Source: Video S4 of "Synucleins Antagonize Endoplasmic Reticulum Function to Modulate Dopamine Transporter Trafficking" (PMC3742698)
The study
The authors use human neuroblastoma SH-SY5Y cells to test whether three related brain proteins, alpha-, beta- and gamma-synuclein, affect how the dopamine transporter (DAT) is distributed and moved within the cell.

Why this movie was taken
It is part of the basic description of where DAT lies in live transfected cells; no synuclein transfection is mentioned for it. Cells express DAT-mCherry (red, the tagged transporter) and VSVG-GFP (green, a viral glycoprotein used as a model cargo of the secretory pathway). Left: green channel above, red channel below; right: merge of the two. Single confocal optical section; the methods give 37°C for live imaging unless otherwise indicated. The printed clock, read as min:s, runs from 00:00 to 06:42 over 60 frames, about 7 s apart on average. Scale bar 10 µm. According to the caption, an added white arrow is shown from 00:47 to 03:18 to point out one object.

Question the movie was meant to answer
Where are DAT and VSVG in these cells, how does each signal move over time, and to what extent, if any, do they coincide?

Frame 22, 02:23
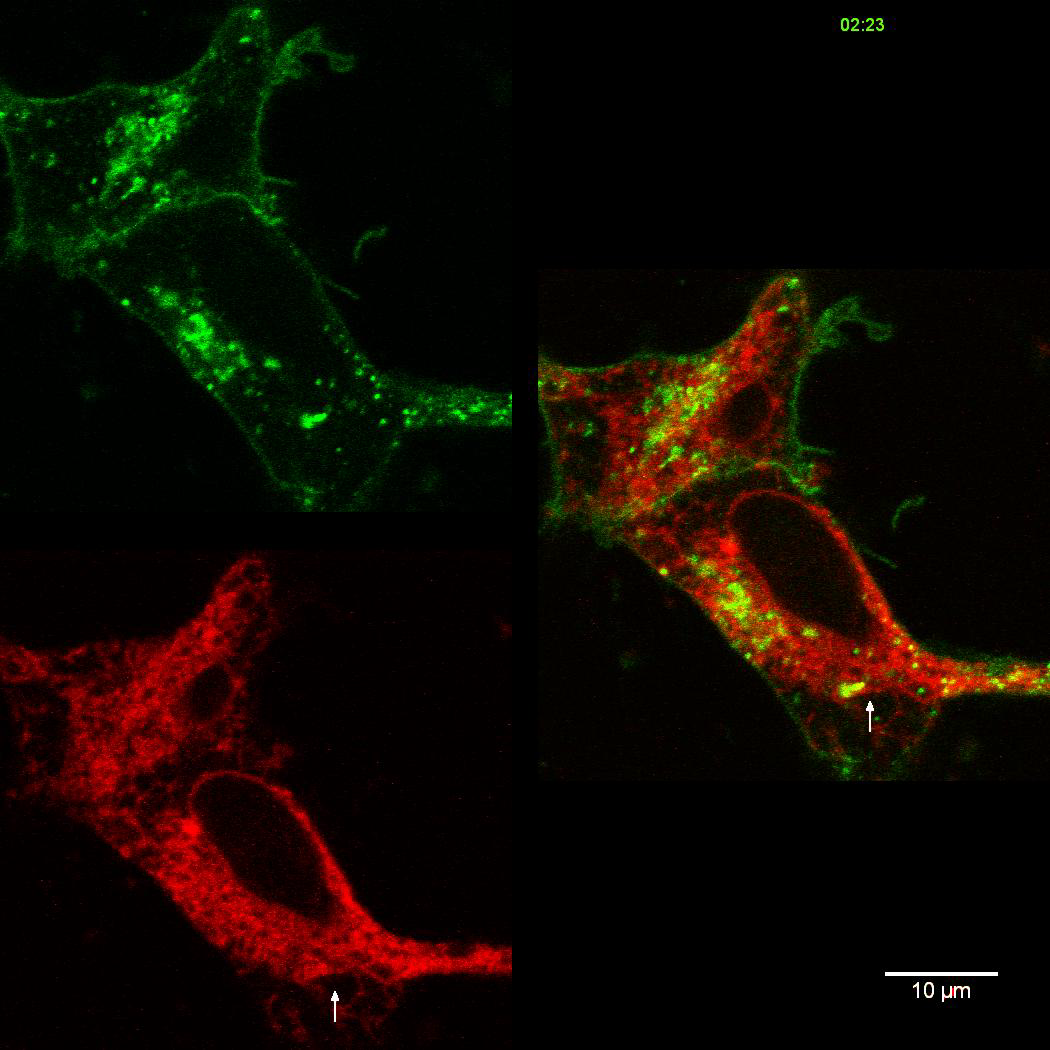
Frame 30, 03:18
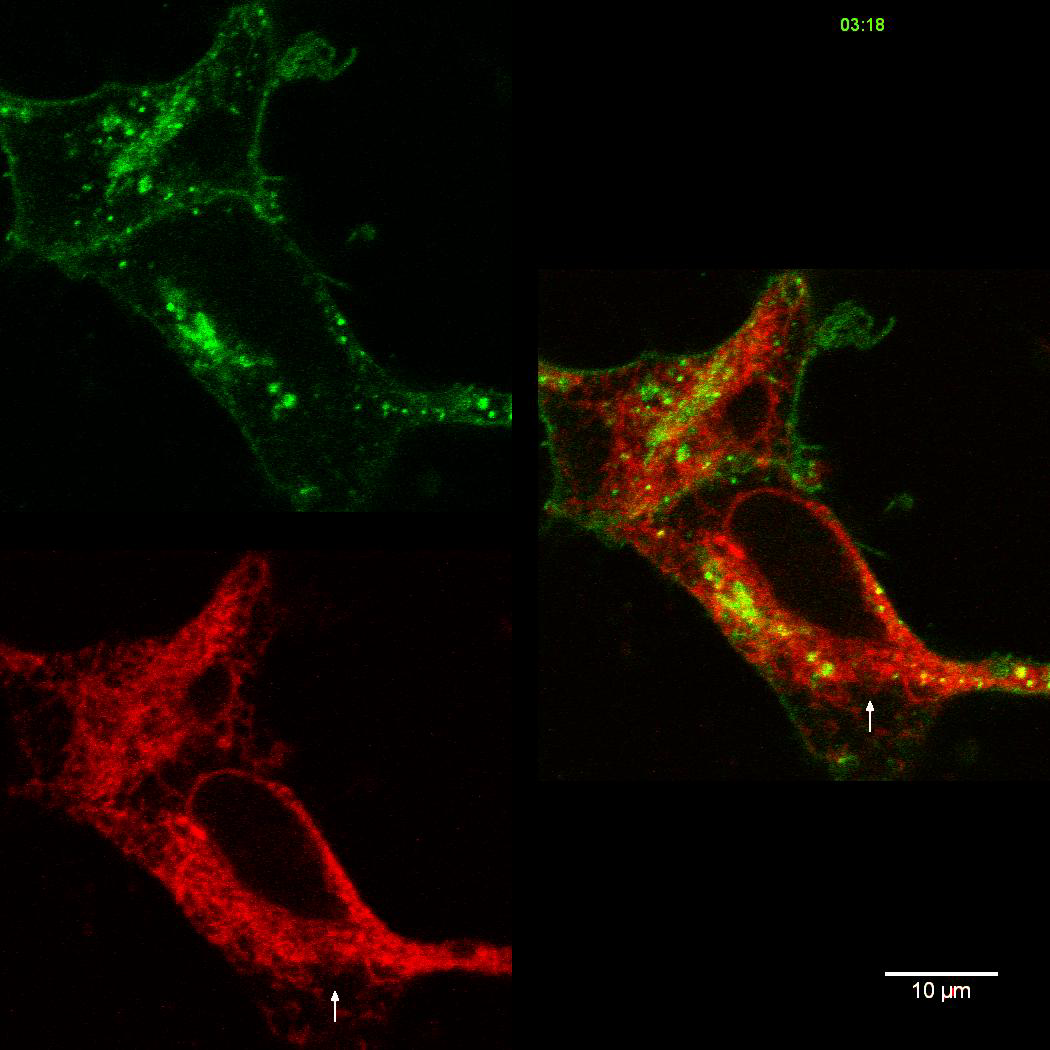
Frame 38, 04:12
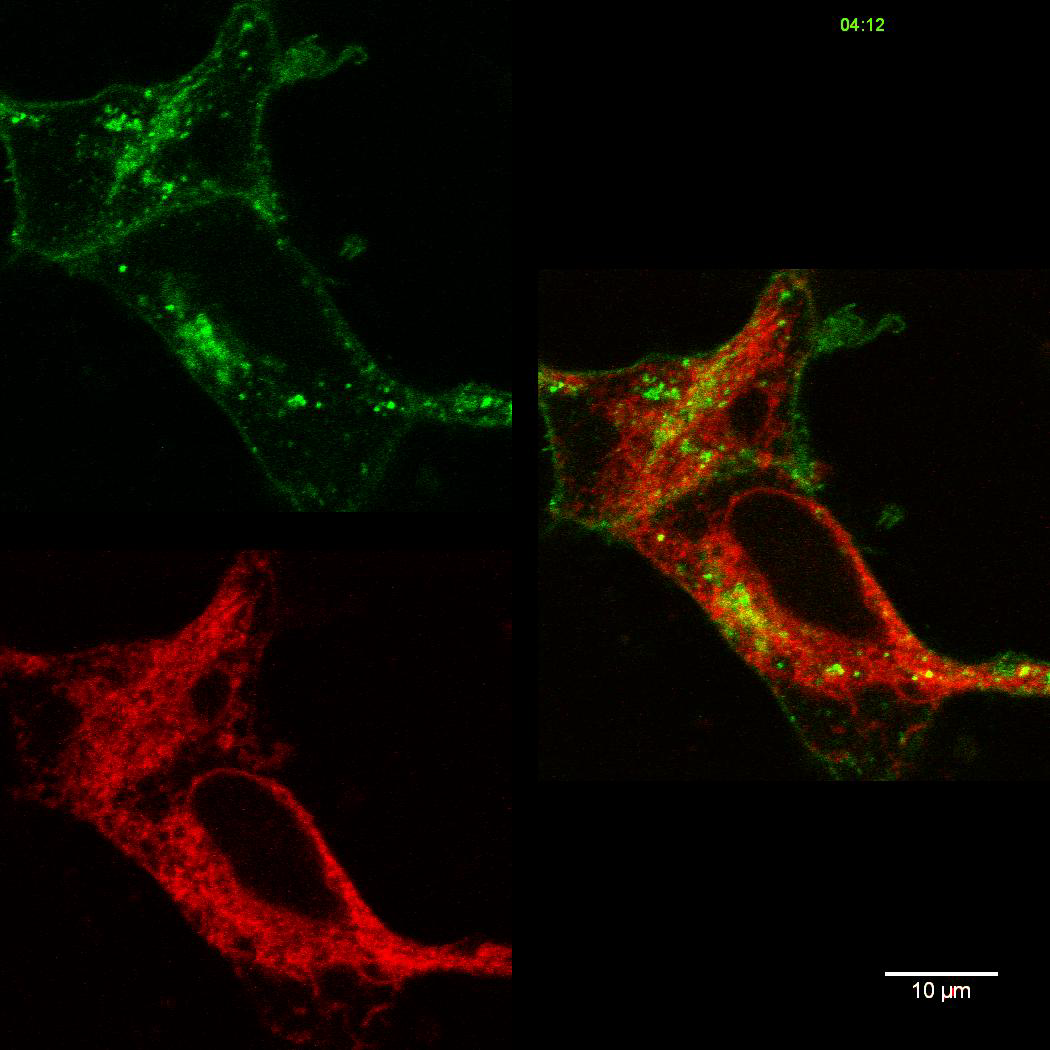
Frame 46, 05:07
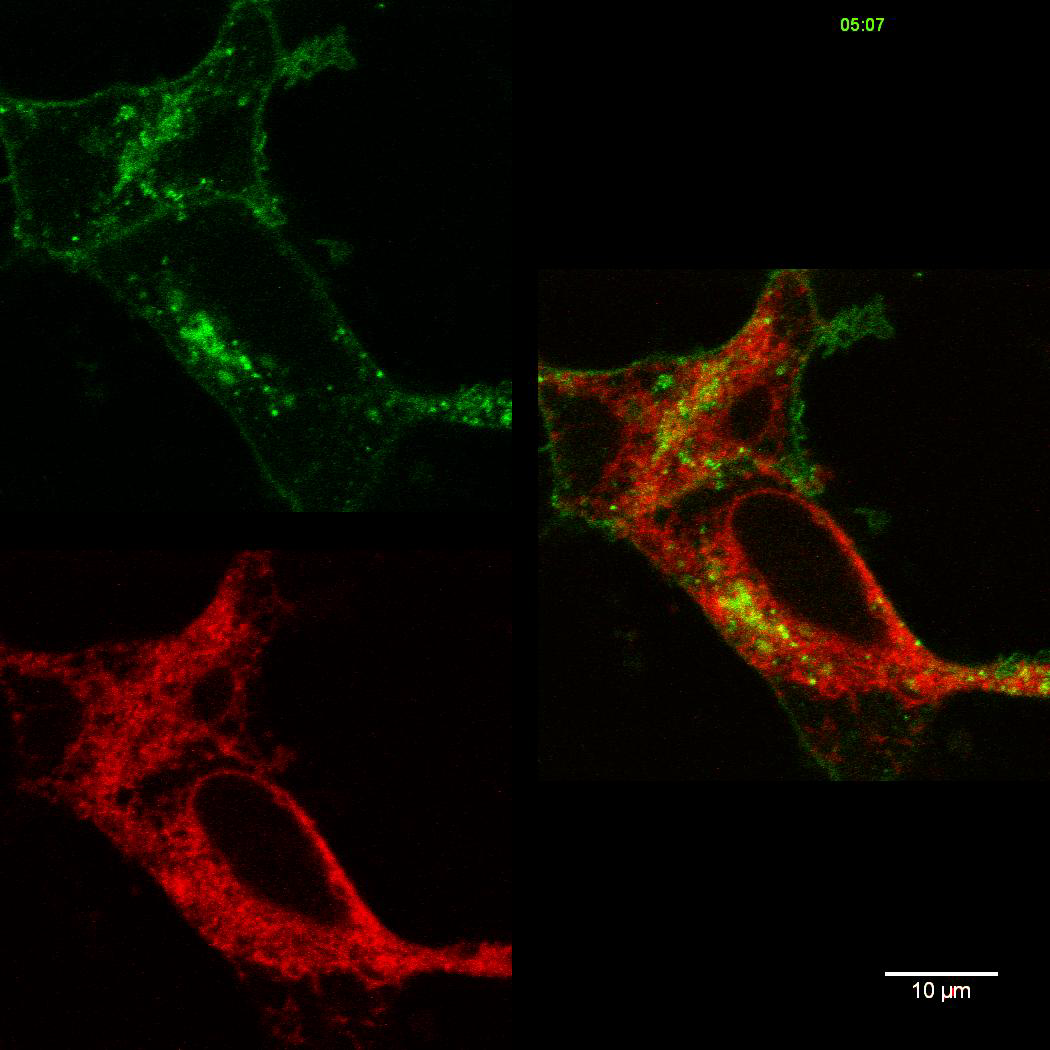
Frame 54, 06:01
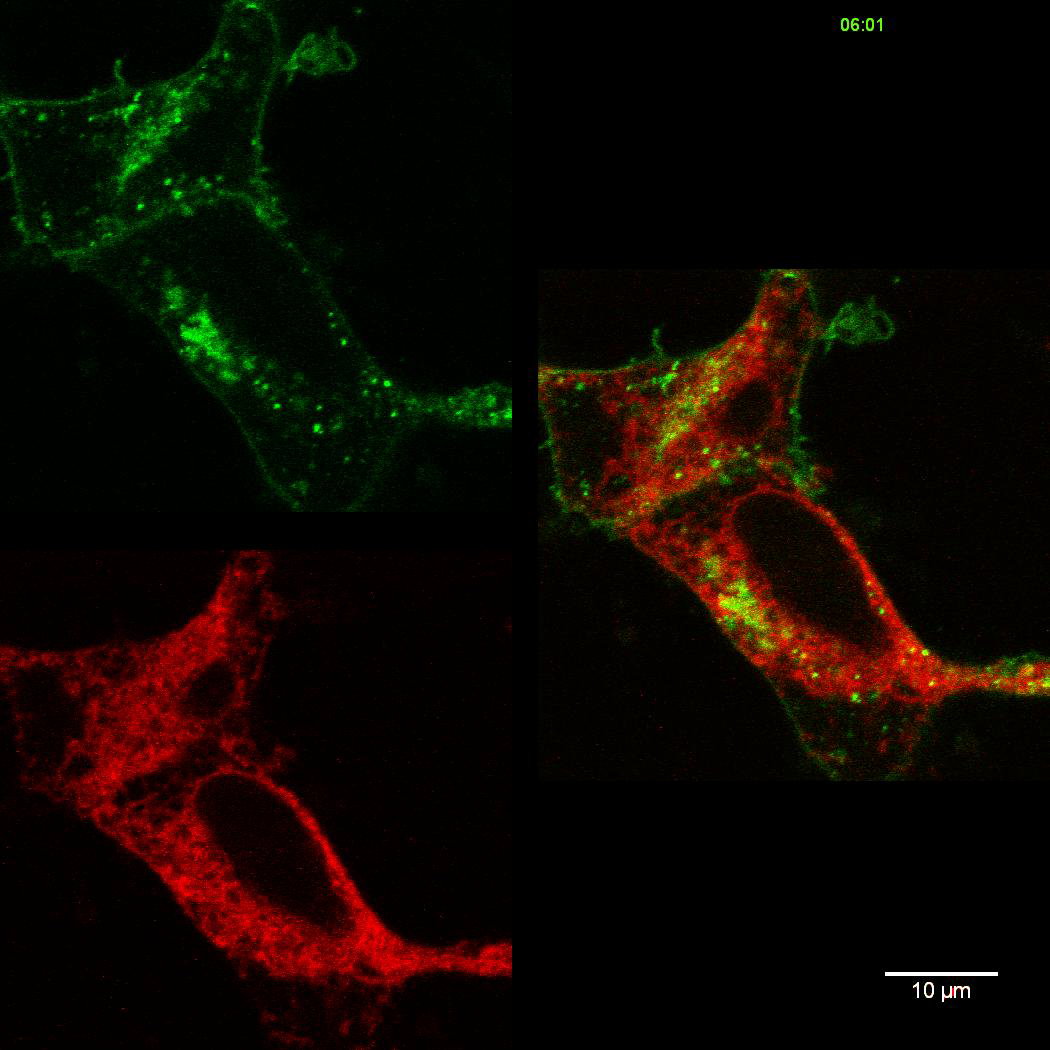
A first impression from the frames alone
Large VSVG bodies repeatedly occupy nearly the same site. Seen: the large body pauses here from about 02:23 to 02:57 and leaves. A VSVG structure coming from the thin cytoplasm settles here at 05:55 to 06:01, and a bright body appears here at 06:36 to 06:42. By eye on the sheets the three positions agree to about 1 µm. Inference: this may be a real docking site, such as a microtubule crossing, an ER contact or an actin-rich trap, at which different or returning bodies stop. The notes treat each arrival separately. Three visits may still be chance, or one body bobbing through the section.

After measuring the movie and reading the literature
Same wandering vesicle probably returned to one spot
In one cell, bright cargo bodies appear three times within about a micrometre of one spot, but the third is probably the first body coming back after sitting dim nearby, which leaves only two bodies and too little evidence for a special stopping place.

What cannot be tested comes first: microtubules, actin and depth were not imaged, so no cause of a stop can be shown, and identity across 7-s intervals is inferred. The sample is one cell.

A large body carrying VSVG-GFP, the one the authors arrow, wanders near the edge of the dense DAT network. The first reader saw bodies at nearly one place three times and suggested a docking site. The positions are right: centres lie 0.62-0.96 µm apart, with local drift of 0.2 px or less. The first visit is a real pause, with steps of 0.09-0.36 µm against up to 1.8 µm before. But the second body is small, 0.62 against 2.3 µm², and the third appears only in the last two frames.

The three are probably two bodies. When the large one left, a broad spot appeared 2.5-3 µm to the left. It is detected in 30 of 30 frames from 29 to 58, against 4 of 28 earlier, and in neither of the last two, when the bright body is at the site. The loss between frames 58 and 59 is the steepest of that whole period. I infer that the large body returned, perhaps also coming back into the section (about 75%). Against this: the spot was faint, other vesicles met and left it, its width gave no proof of defocus, a weak peak remained near it at frame 59, and the reappearing body is about three times brighter.

The second visit is another body, which came up from the thin cytoplasm while the faint spot was still visible. So a shared site rests on two bodies. Random placement along the measured mesh edge gives such an overlap in 6% of cases for this stop and 12% for any of the large body's three stops. A randomly directed return step would land this close in 10%. These are low but not decisive values for a place chosen after looking. Another bright body passed about 1 µm away in frames 39-41 without stopping, and two other places were occupied for more frames (14 each, against 12). A weak trap is not excluded, but nothing singles this spot out.

No other movie tests it. The paper names the moving vesicle in a caption and, in the passages read, says nothing of where it stops; the figures opened do not show this experiment. Pausing of vesicles at microtubule crossings, with motion in depth, is known (PMC5482975). A fast volume movie with labelled microtubules would settle identity and cause.

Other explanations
1) Shared docking or steric site. For: two different bodies paused 0.66 µm apart; random placement gives this in 6-12%. Against: only 2 bodies, a third passed about 1 µm away without stopping, longer occupancy at two other places, site chosen after the fact. About 15%. 2) Third body is new, from outside the section. For: much brighter than the spot (fit integral about 12,000 to 35,000-41,000); the residual peak at frame 59. Against: the spot disappears in the same interval; a body coming back into the section would brighten. About 25%. 3) One body fixed at the site bobbing through focus. Excluded for visits 1-2: the body is seen leaving in frames 28-30, and both bodies are seen apart in frames 52-54. 4) Preference for a zone inside the mesh edge rather than a point: bodies lie a median 15 px (1.3 µm) inside the thresholded edge, range 2.6 µm inside to 1.5 µm outside; not compared with all vesicles, so untested. 5) Drift, repeated frames, scaling: no duplicate frames, local drift <=0.2 px, green total falls smoothly by 26%; these do not explain it.

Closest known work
Nearest: PMC5482975 (opened, passages): endolysosomes pause at microtubule intersections when their size is comparable to the spacing, temporarily (about 6 s), with z shifts; it cites the earlier Bálint 2013 result (not opened). Same: vesicles pause, then move on. Differs: microtubules imaged, many events, other cargo. Left as new here: only a possible repeat use of one spot, by two bodies in one cell, not above chance. PMC12937800 (opened, passages): pause-and-run motion of Rab6A secretory vesicles and early endosomes. PMC8302662 (opened, passages): enlarged lysosomes less motile and held before the axon; ER-lysosome contacts enriched at a pre-axonal region, in neurons. PMC6605799 (abstract only): exocytosis hotspots near focal adhesions; no fusion is shown here.

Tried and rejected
Nearest-maximum tracking from the large body jumped to small vesicles from frame 33; replaced by fixed boxes, listed maxima and a hand-set path. That path and its threshold (18) were set after seeing the maxima, so 30 of 30 is not a blind test. Width test of defocus inconclusive: sigma 3.7-6.1 px in the faint period, 4.7-4.8 at frames 59-60; integrals unreliable through overlap and saturation (up to 29% of large-body pixels). A Monte Carlo return step in a random direction gives 10% for landing within 0.62 µm of visit 1: so a return to just this spot is itself not expected from an undirected step. Full track randomisation not possible with two large bodies; the nulls place only the second body's pause. Searches for DAT endosome motility and for Bálint 2013 found nothing closer.

